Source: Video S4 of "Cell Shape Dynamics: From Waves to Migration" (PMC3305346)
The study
The authors film single Dictyostelium discoideum amoebae, extract the cell outline in every frame with an active-contour (snake) algorithm, and measure how local shape and local boundary motion change over time.

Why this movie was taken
To view the whole-cell outline and the area touching the surface together. The cell is wild type (AX3), starved and developed (5 h unless otherwise specified), dyed in the cytoplasm with CellTracker Green, and on a surface it can adhere to. Fluorescence and internal reflection microscopy (IRM) were recorded together with a 40x objective. The grey picture is the IRM image; the dark area inside the purple line is the cell-surface contact region (footprint), which can be in more than one piece. The outer multicoloured line is the boundary of the entire cell, coloured by local curvature: red appears to be strongly convex, blue concave. One panel; no printed clock. 199 frames over 13 min, about 4 s apart. Yellow scale bar 5 µm. White margins appear to be blank padding.

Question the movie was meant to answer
How do the shape of the cell boundary and the surface contact region change over time, and how do they relate to each other?

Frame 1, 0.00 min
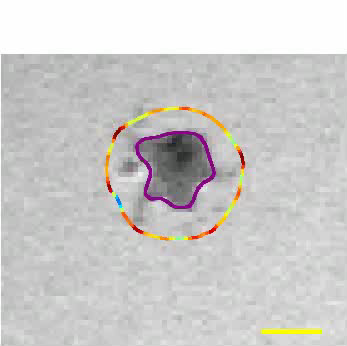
This Dictyostelium amoeba, after about five hours of starvation, should be entering the stage at which cells become chemotactic and polarised. Such cells crawl by polymerising Arp2/3-branched actin into pseudopods, while myosin II contracts the cortex at the sides and rear. They have no integrin focal adhesions; from other work, they hold on through broad, short-lived contacts, and developed cells grip at least ten times more weakly than vegetative ones, without needing the membrane proteins SadA or SibA that matter before starvation [PMC4172474]. A protrusion can therefore extend above the surface before it sticks, and recording the whole outline and the footprint together tests how closely shape changes and attachment are coupled.

At the start the cell is not visibly polarised. Its outline is nearly round, about 11 µm across, with several weak convex bulges spread around it and one small concavity, so no single front dominates. Only its central underside is close to the substrate: the dark IRM footprint is one lobed patch about 6 µm wide, covering roughly a quarter to a third of the cell's projected area, and a wide rim overhangs it. The footprint's lobes probably mark where contact is locally spreading or peeling away. A small dark spot beyond it, under the rim, may be another close approach of the membrane. One frame cannot give the direction of movement.

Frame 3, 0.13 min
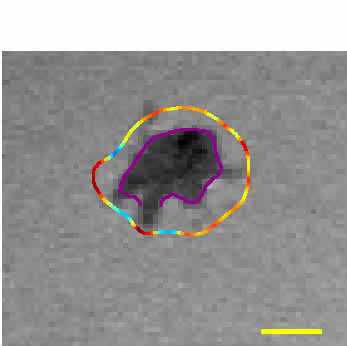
The amoeba has begun to break its symmetry by pushing out a pseudopod on one side while spreading its contact beneath that same side. Within about 4 s the footprint fills its former notch and takes in the isolated dark spot, supporting the earlier reading of that spot as a close membrane approach. The outline there bulges modestly at first, then forms a distinct convex lobe with concave flanks, about 1.2 µm beyond the starting edge after 8 s. Branched actin polymerisation probably drives this, with the new contact giving it purchase, though two steps cannot establish cause.

The lobe's tip still overhangs the surface by about 2 µm, so protrusion and attachment share a direction but not an edge. A second, narrow strip of close contact, faint at the start, now runs almost to a neighbouring convex corner; the traced footprint is open there and probably misses it. The opposite footprint margin has barely moved, so the cell is spreading rather than translocating. The whole image darkened, so a darker footprint need not mean tighter adhesion.

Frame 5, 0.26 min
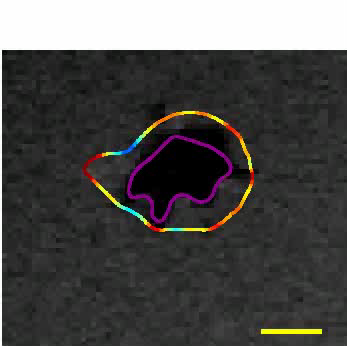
The amoeba is extending its pseudopod without bringing attachment up beneath it. Over about 8 s the blunt lobe becomes a pointed projection, and the concavity on one flank deepens at its base, so growth stays confined to a small sector. The tip gains about 1.2 µm on the opposite edge of the cell, roughly 9 µm/min and at a steady pace, and the gap between tip and nearest footprint margin widens from roughly 2.3 to 3.7 µm, part of that because the footprint trace shrinks in the darkened image. This fits localised actin polymerisation pushing out a pseudopod that is not yet attached, while the existing contact probably anchors the body. The early coincidence of spreading contact and protrusion therefore did not persist.

The footprint largely keeps its lobed shape. It appears displaced away from the pseudopod, but only because the view follows the lengthening cell, not because the contact crawls backward. The narrow contact strip is now traced as a prong reaching almost to the convex corner, confirming the earlier suspicion. Severe darkening makes the trace cut across dark contact on the side away from the prong, so footprint loss there is unproven.

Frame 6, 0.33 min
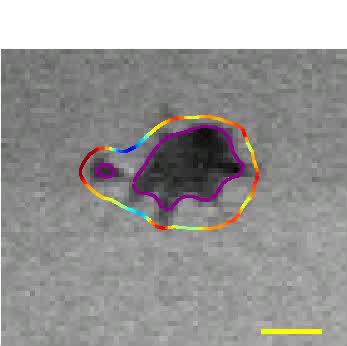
The pseudopod has touched down. Within this roughly 4 s step, a separate close contact about 1.6 µm wide appears beneath it, about 1.3 µm behind the tip and cut off from the main footprint by a similar stretch of lifted membrane. The amoeba therefore extended first and attached afterwards, making a new foothold instead of spreading the old contact forward. Touchdown does not interrupt extension: the tip lengthens the cell by about 0.6 µm, the same pace as before, while changing from pointed to broad and blunt, as if the pseudopod were flattening onto the surface. Actin pushing downward or simple settling could bring the membrane close enough to adhere, though IRM shows proximity rather than adhesion strength.

The body has not followed: the opposite edge has not retracted, and the flank concavity remains deep, leaving a neck behind the new contact. With image brightness restored, the main footprint again reaches the margin previously cut off, so that apparent loss was not detachment. The side prong's dark strip persists, although its trace is shorter.

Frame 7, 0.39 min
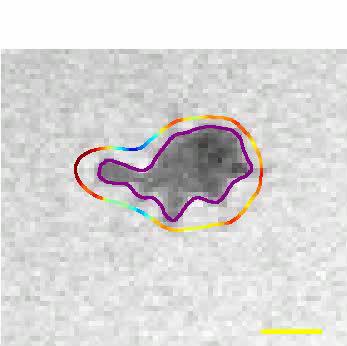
The amoeba has joined its new foothold to the main contact. Over about 4 s, the lifted membrane between them has come down close to the surface, leaving a continuous bridge of contact roughly 1.6 µm wide through the neck. The bridge darkens against its surroundings even though the whole image has brightened, so a real closure is likely. The membrane probably zipped down from contact already on both sides, as the pseudopod's underside settled and surface adhesion molecules engaged.

The tip meanwhile lengthened the cell by about 0.8 µm, and its overhang beyond the contact grew from about 1.3 to 1.9 µm. Protrusion thus continued while attachment filled in behind it, supporting the extend-first, attach-later order seen earlier.

The rear has not clearly retracted; its slight outward shift is shared by the footprint and neck and comes from the view following the cell. The side prong is traced fully again, consistent with persistent contact, while the convex corner beside it has become blunter.

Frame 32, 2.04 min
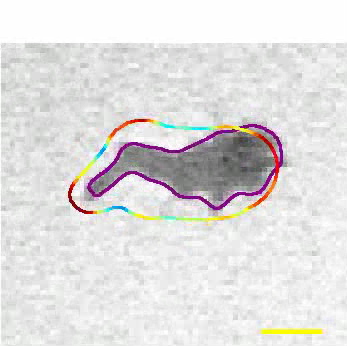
The amoeba is transferring its body forward over a nearly stationary contact, then launching a new pseudopod. Measured against persistent footprint landmarks, such as the side prong, the tip stalls from about 0.7 to 1.8 min while the rear retracts about 1.4 µm. The front swells into a broad lobe and the neck fills, so cytoplasm is probably being driven forward by rear myosin II contraction.

The rear contact does not release in step: by 1.5-1.8 min the footprint projects beyond the traced cell edge. Thin adherent membrane holding too little cytoplasmic dye could explain this, though channel misalignment could contribute.

Between 1.77 and 2.04 min, one corner of the blunt front extends about 3 µm. A narrow tongue of contact follows beneath it, about 1.5 µm behind the tip and continuous with the old footprint, unlike the earlier isolated touchdown. The other corner persists, suggesting a split front.

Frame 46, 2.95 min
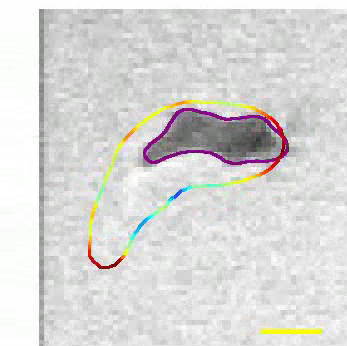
The amoeba has turned: one branch of its split front wins and grows into a long, unattached pseudopod while the rear lets go. Between 2.17 and 2.63 min the rival convex corner flattens and extension is slow. The winner then swings toward the side-prong flank, and its tip moves from about 3 to nearly 10 µm beyond the nearest contact, fastest in the last 8 s (roughly 0.5 µm/s). No contact forms beneath it, so a new foothold is not needed to keep extending.

The front tongue of contact barely changes, suggesting it holds the cell while the rear footprint shortens by about 4 µm and the prong disappears. Most of that loss coincides with the pseudopod's surge. Actin polymerisation probably drives the extension, with myosin II contraction at the rear possibly pushing cytoplasm forward.

The rear contact's overhang beyond the cell edge largely vanishes at the end, favouring late-releasing thin membrane over fixed channel misalignment.

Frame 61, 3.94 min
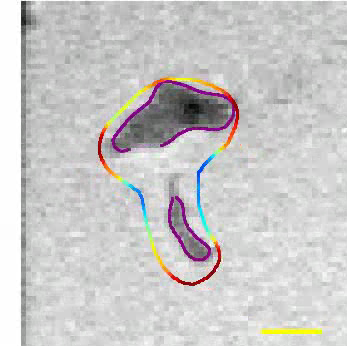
The amoeba abandons its long, unattached pseudopod and replaces it with a new one that finds a foothold. Between about 3.15 and 3.41 min the old tip withdraws nearly 4 µm, so the branch that "won" earlier dominated only temporarily. Its base is not lost, because a close contact appears ahead of the front tongue and the tongue extends about 2 µm to take it in. Cortical tension probably pulled back a protrusion lacking attachment, although weakened actin polymerisation would also fit.

By 3.61 min a pseudopod erupts from the formerly concave flank, growing at roughly 25 µm/min over its first 12 s. A small contact is already visible about 1.5 µm behind its tip at 3.68 min, within 4-8 s of the eruption and while it is still growing fast, so it touches down sooner than the first pseudopod did. A second contact forms near the tip by 3.81 min. By 3.94 min they have become a strip about 5.5 µm long, still separate from the main footprint, while the tip broadens and slows. The order, extend and then attach, is the same as before. The main footprint persists, though shorter at the old rear, probably anchoring the body through both events.

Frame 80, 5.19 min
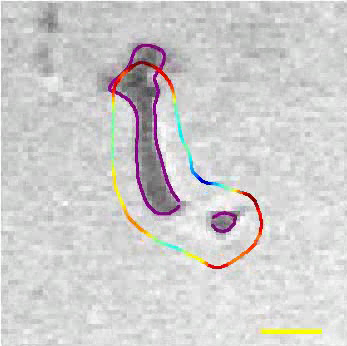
The amoeba moves its body onto the new foothold, then turns by sending out another pseudopod from the side of its front. The old body narrows from about 11 to 5 µm as its footprint shrinks inward, while the pseudopod widens into the main cell body. Rear myosin II contraction is probably driving cytoplasm forward.

The isolated strip joins the old footprint through faint contact visible by 4.60 min, much more slowly than the first bridge, leaving one long narrow contact. Its rear end outlasts the body above it, projecting about 1.4 µm beyond the traced edge, again consistent with late-releasing thin membrane.

After the earlier tip stalls, the side lobe grows at roughly 11-13 µm/min from 4.60 to 4.99 min, then slows. A small contact appears about 1 µm behind its tip by 4.79 min and stays put relative to the main footprint while the tip advances past it. Attachment here accompanies early extension, so the lag between protrusion and contact varies. The slowing comes later, so touchdown alone does not stop growth.

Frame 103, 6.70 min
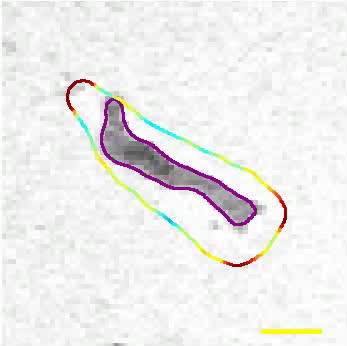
The amoeba is steering by trial protrusions and ends as a long, polarised cell. First, the late rear contact lets go by 5.45 min, losing nearly 5 µm while the cell's rear edge moves little over 1 µm. The side lobe's small foothold enlarges and joins the main footprint by 5.71 min. An untraced patch, probably a neighbour's contact, comes within about 4 µm of the rear from 5.5 to 6.2 min; any influence on steering is unknown.

A pseudopod meanwhile grows over 8 µm beyond that foothold without attaching. Its tip withdraws a little over 1 µm by 5.91 min and about 2 µm by 6.04 min, even as a spot of contact appears beneath its base at 5.84 min and joins the foothold. A new front then emerges from the flank over this contact and extends at about 20-25 µm/min until 6.43 min, when the cell is about 23.5 µm long. Contact stays within about 1-2 µm of its tip, so attachment here nearly keeps pace with protrusion.

The front then slows and broadens, and the cell shortens to about 21 µm. The rear footprint shrinks ahead of the edge, leaving a narrow, unattached tail, unlike the earlier late-releasing rears. Adhesion probably weakened before myosin II contraction drew the tail in.

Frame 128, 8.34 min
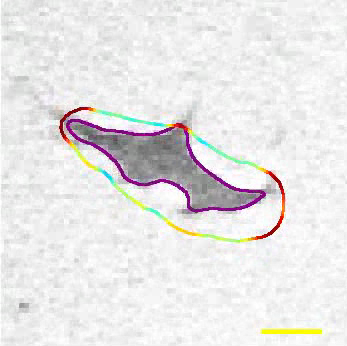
The amoeba steers by splitting its front again, and this time the rejected branch is held by its foothold. By 7.22 min, contact has spread into one front corner almost to the cell edge, yet that corner stalls. The other corner extends unattached, gaining about 4 µm between 7.48 and 7.68 min (roughly 20 µm/min) until it overhangs the nearest contact by more than 8 µm. It then stops abruptly, before any contact is clear beneath it: a faint spot at 7.81 min grows into a strip almost 4 µm long by 8.08 min and joins the main footprint by 8.14 min. Attachment therefore neither selects the winning branch, nor is needed for fast extension, nor ends it. Pseudopods elsewhere also tend to grow steadily for about 15 s and then stop [PMC2920832], probably following local actin polymerisation.

The stalled corner stays sharply convex over its contact and moves only about 1.5 µm on the substrate in a minute, while the outline straightens around it, suggesting that adhesion resists cortical tension. Faint streaks beyond it could be thin membrane or retraction fibres.

The unattached tail is drawn in by 7.22 min. Rear edge and footprint then advance together by about 5 µm, consistent with myosin II contraction coordinated with release.

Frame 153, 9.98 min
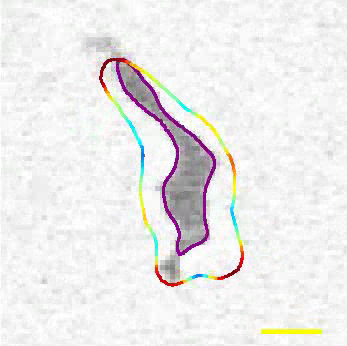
The amoeba shifts between spreading its contact under a blunt front and outrunning it with a new pseudopod. By 8.60 min the footprint has widened almost to the leading edge, and a small flank bulge has appeared that flattens by 8.86 min. One front corner then outgrows the footprint, overhanging by 4-5 µm at 9.19 min as the cell reaches its greatest length, nearly 25 µm. A contact shows beneath it at 9.26 min, is isolated and traced by 9.32 min, and has fused lastingly by 9.72 min, as the front broadens: again extend, attach, join.

The rejected corner pinned earlier lets go by 9.19 min, briefly leaving contact outside the traced edge, so its foothold only delayed retraction. The losing front corner also stays sharp over contact, nearly fixed on the substrate as the rear closes on it, before smoothing out by 9.98 min. A convexity born at the front thus slides back along the outline while it stays put on the surface. Myosin II probably drives the rear retraction, narrowing the rear footprint, while a dark patch behind could be membrane left attached.

The front ends with two convex corners. One has a small, untraced contact nearly at its tip; the other overhangs the surface. Which will win is unclear.

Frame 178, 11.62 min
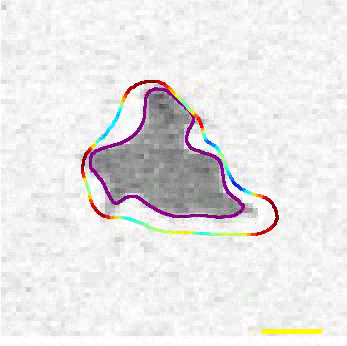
The amoeba pauses and shortens, tries one narrow pseudopod, then flattens onto the surface and turns. Between 9.98 and 10.77 min the rival corners merge into a rounded front, and the small contact beneath one of them fades, so early touchdown did not by itself make that corner win. The tail contact breaks into a shrinking remnant as the cell shortens from about 20 to 15 µm, probably through myosin II contraction with weakened adhesion.

A narrow pseudopod then appears with contact already under its tip: a strip forms there at 10.83 min and is continuous with the footprint by 10.90 min. The tip outruns this contact, overhanging what is visible by about 3 µm at 11.10 min. It then broadens, while contact spreads sideways from its base almost to both flanks. From 11.10 to 11.62 min the footprint more than doubles, from roughly a third to well over half of the projected cell, while outline area grows by only about a third. Attachment can therefore expand by lowering overhanging membrane.

Finally one corner extends sideways at roughly 20-25 µm/min. Contact at first reaches almost to its edge (11.42-11.49 min), then falls about 2 µm behind, while the earlier tip becomes a blunt corner.

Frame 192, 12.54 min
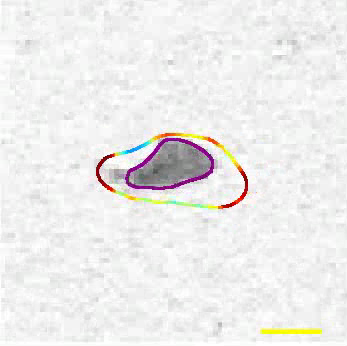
The amoeba turns into its side branch, then contracts and gives up most of its grip. By 11.75 min, contact has caught up to within about 1 µm of the branch tip. The losing front is absorbed into a new rear, where some contact briefly outlies the traced edge, again suggesting late-releasing membrane. The branch then outruns its footprint, overhanging it by about 5 µm between 12.02 and 12.28 min, when the cell is about 20 µm long.

No foothold forms beneath that tip, which withdraws by about 2 µm. The rear advances further, roughly 5 µm in 20 s, so the cell shortens to about 12.5 µm. The forward contact keeps its shape while rear contact is lost, probably anchoring the cell as myosin II contracts; a faint patch under the tail may be untraced residual contact.

Footprint and outline areas both fall by more than half from 11.62 min. Because volume should change little, the cell has probably become taller, though dye-edge tracing could exaggerate this. Shortening at 9.98-10.77 min looked similar, so spreading and contraction seem to alternate.

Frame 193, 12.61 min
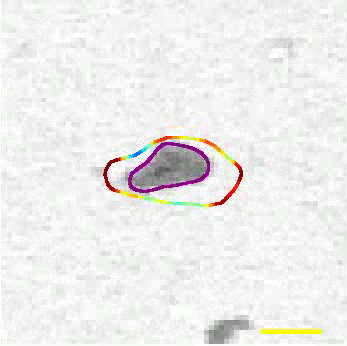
The amoeba is still contracting around its remaining foothold, now almost entirely from the rear. In about 4 s it shortens from roughly 12.5 to 11.5 µm: the tail is drawn in by about 0.8 µm, while the tip, which had been withdrawing for some 20 s, gives up at most about 0.3 µm, judged against the footprint and a fixed mark on the substrate. The footprint keeps its shape and place, shrinking only slightly, so contact probably anchors the cell while myosin II-driven tension pulls in the unattached tail. The front has passed from withdrawal to a near standstill.

The front's rounded cap now has two convex corners with a flatter edge between them. This could be the start of another split, but neither corner has extended or gained contact, so uneven retraction fits as well. The faint patch under the tail has dwindled toward the footprint, consistent with residual contact peeling away.

About 10 µm from the cell's edge, where only a speck was visible, a dark patch nearly 4 µm long appears; it may be an untraced neighbour touching down.

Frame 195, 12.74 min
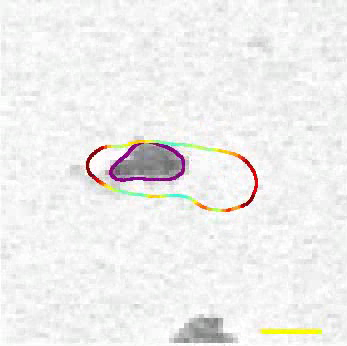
The amoeba stops contracting and bursts forward without a foothold. It first shortens slightly more, to about 10.8 µm. In the next 4 s or so, the front advances roughly 3 µm relative to the rear of the footprint, about 45 µm/min and among the fastest extensions in this movie, making the cell nearly 14 µm long. The two front corners are absorbed into one broad, rounded cap, so the split I suggested did not develop.

No contact appears beneath the cap, which overhangs the footprint by almost 6 µm. The footprint shrinks modestly but stays put, so it probably anchors the cell. The body over it narrows by about 1 µm while the rear hardly moves, fitting cytoplasm squeezed forward by myosin II tension. A pressure-driven bleb is possible given the speed and smooth cap, but rapid actin polymerisation fits too; outlines alone cannot separate them.

The distant dark patch widens, consistent with a neighbour's contact spreading.

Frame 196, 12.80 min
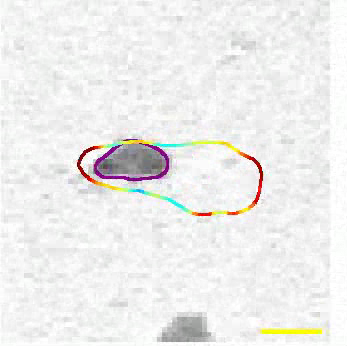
The amoeba keeps extending its front without a new foothold, but more slowly, and its rear now starts to follow. Measured against the stationary footprint, the tip gains about 1.7 µm in 4 s (roughly 25 µm/min, against 45 before), lengthening the cell to about 15 µm and the front overhang to about 7.5 µm. The smooth cap spreads into a broader front with a flattened leading face and distinct corners. A single rapid pressure-driven bleb becomes a little less likely; continued actin-driven advance and broadening fit better, though outlines cannot settle it. A faint spot beneath the front is no darker than marks elsewhere, so it is not convincing contact.

The footprint has stopped shrinking, supporting its role as an anchor. The tail advances about 0.6 µm toward it while the body above narrows slightly and its free flank becomes more concave, as if myosin II tension were driving cytoplasm into the front.

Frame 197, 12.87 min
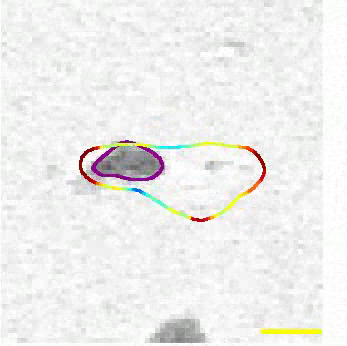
The amoeba's front is slowing and dividing into two, while its underside may be starting to find a foothold. The leading tip gains only about 0.8 µm against the footprint in 4 s (about 12 µm/min, down from 25 and 45). One front corner takes most of this advance, and the opposite corner sharpens sideways by about 0.5 µm. The edge between them draws back, so the flattened face is separating into competing protrusions. Actin polymerisation has probably become concentrated at the two corners while cortical tension pulls in the edge between them.

The faint spot I discounted beneath the front has darkened and lengthened to about 2 µm in the same place, about 2.5 µm behind the tip, with a smaller spot ahead. This strengthens the case for an early touchdown, although it is untraced and similar marks lie outside the cell.

The main footprint hardly changes as the tail creeps another 0.3 µm toward it, so it probably still anchors the cell.

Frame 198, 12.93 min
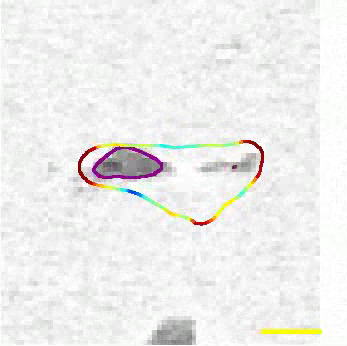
The amoeba is planting its leading corner on the surface as that corner stops advancing. The two faint marks beneath it have merged and lengthened in about 4 s into an isolated strip of close contact nearly 5 µm long, ending within about 0.5 µm of the leading edge. The footprint trace picks up only a dot of it, but its growth along the pseudopod settles my doubt: this is a touchdown.

The cell stays about 15 µm long and its tip gains almost nothing against the main footprint, while the leading face squares off, probably as the pseudopod flattens onto the substrate. Slowing began while contact was only faint, so adhesion need not be its cause. The other corner, still without contact, gains only about 0.3 µm, and the edge between them becomes slightly concave, so the split persists.

The main footprint narrows by about 0.5 µm but stays in place. A faint tongue reaches about 1 µm from its front toward the new strip, leaving roughly 2 µm still lifted, possibly the start of another bridge.

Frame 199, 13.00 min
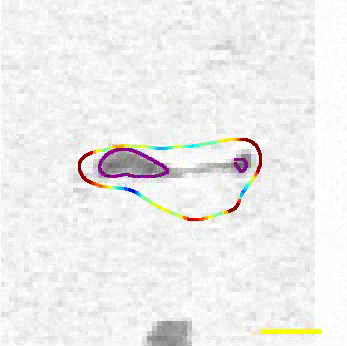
The amoeba has linked its new foothold to the main contact, while the competing side of its front pushes out again. A thin, faint bridge about 0.5 µm wide now spans the roughly 2 µm that was still lifted 4 s earlier, confirming the bridge I suspected. Membrane probably zipped down from the contacts on both sides. The foothold stays put on the substrate and darkens near the tip, where the trace now catches a patch about 1 µm across.

The attached corner gains at most about 0.2 µm. Beside it, the formerly concave edge bulges by about 1.3 µm into a new convex corner, roughly 20 µm/min, with a deeper notch between the two. Local actin polymerisation has probably restarted there, over membrane with no visible contact, so the foothold has not settled the direction.

The main footprint loses about 0.9 µm at its rear as the tail advances about 0.4 µm, consistent with release under myosin II tension. The movie ends with the recurring sequence intact: extend, attach, join, release. Outline and footprint are coupled, but with a variable lag.

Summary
This amoeba crawls by extending pseudopods above the surface, then attaching, joining and releasing contacts. Actin polymerisation probably drives extension, and myosin II contraction probably drives retraction; neither is imaged. At 0 min the cell is nearly round over one central footprint. A pseudopod extends, touches down separately at 0.33 min and joins the main contact at 0.39 min; the body follows by about 1.8 min. The cell then turns repeatedly by splitting its front or budding from a flank. A long unattached pseudopod wins at 2.95 min but withdraws by 3.41 min, and a flank pseudopod that touches down at 3.68 min, seconds after erupting, replaces it. The cell is longest after fast extension, about 23.5 µm at 6.4 min and nearly 25 µm at 9.26 min. It shortens by 10.77 min, flattens until the footprint is about 0.6 of its projected area at 11.62 min, and contracts to about 11 µm by 12.67 min. A fast unattached extension follows. Its foothold appears at 12.93 min and is faintly bridged to the main contact by 13.00 min, as another corner bulges out.

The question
The movie answers this partly. Both boundaries change continually, and they are coupled with a variable lag. Usually the outline leads: convex pseudopods overhang the surface, then contact forms as an isolated patch that joins the footprint (0.26-0.39, 3.61-4.60, 7.48-8.14, 12.74-13.00 min). Sometimes contact nearly keeps pace (about 6.0-6.4 min) or lies almost under the tip from the start (10.83-10.90, 11.42-11.49 min). It can also spread with much smaller outline growth (11.10-11.62 min). The contact share of the projected cell swings between about 0.6 (near 2, 8.7 and 11.6 min) and 0.3 or less after long extensions (3.0, 6.4, 11.1, 12.8 min). The rear footprint may release after the outline retracts (2.04 min) or before it (6.70 min). Contact can hold a convex corner nearly still on the surface while the cell passes it (8.34 min), but it neither selects the winning branch nor is required for extension; at 7.68 min the tip stopped before any contact was clear beneath it. One cell, untraced faint contacts, passing neighbours and outlines without force or height measurements leave causation and generality open.

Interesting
1. A rejected front corner stayed sharply convex over its contact (8.34 min), moving only about 1.5 µm in a minute, and let go by 9.19 min; a second losing corner did much the same. Adhesion may temporarily resist cortical tension and preserve curvature. Confidence is moderate, because a persistent actin structure could do the same. Compare corner lifetimes, with an actin reporter, in cells of altered grip. talA-null cells, more adhesive than wild type after 5 h of development, should hold corners longer, whereas sadA-null cells are a poor test because they adhere normally by 6 h [PMC4172474].

2. The footprint more than doubled while the outline grew by only a third (11.10-11.62 min), then both areas fell by more than half by 12.54 min. The cell may alternate between flattening and contracting into a taller shape. The area change is fairly secure; the height change and any rhythm are speculative. Test with fast three-dimensional imaging of height and volume alongside IRM, with and without myosin II; on several coatings myosin II-null cells have larger contact areas than wild type [PMC3916393].

3. The front jumped about 3 µm in 4 s without a foothold (12.74 min). This could be a pressure-driven bleb or rapid actin growth. The speed is clear, the mechanism uncertain; later squaring slightly favours actin. Image LifeAct and a membrane marker at sub-second intervals: a bleb should expand abruptly, lack F-actin at first and leave an actin scar behind it [PMC7007555].

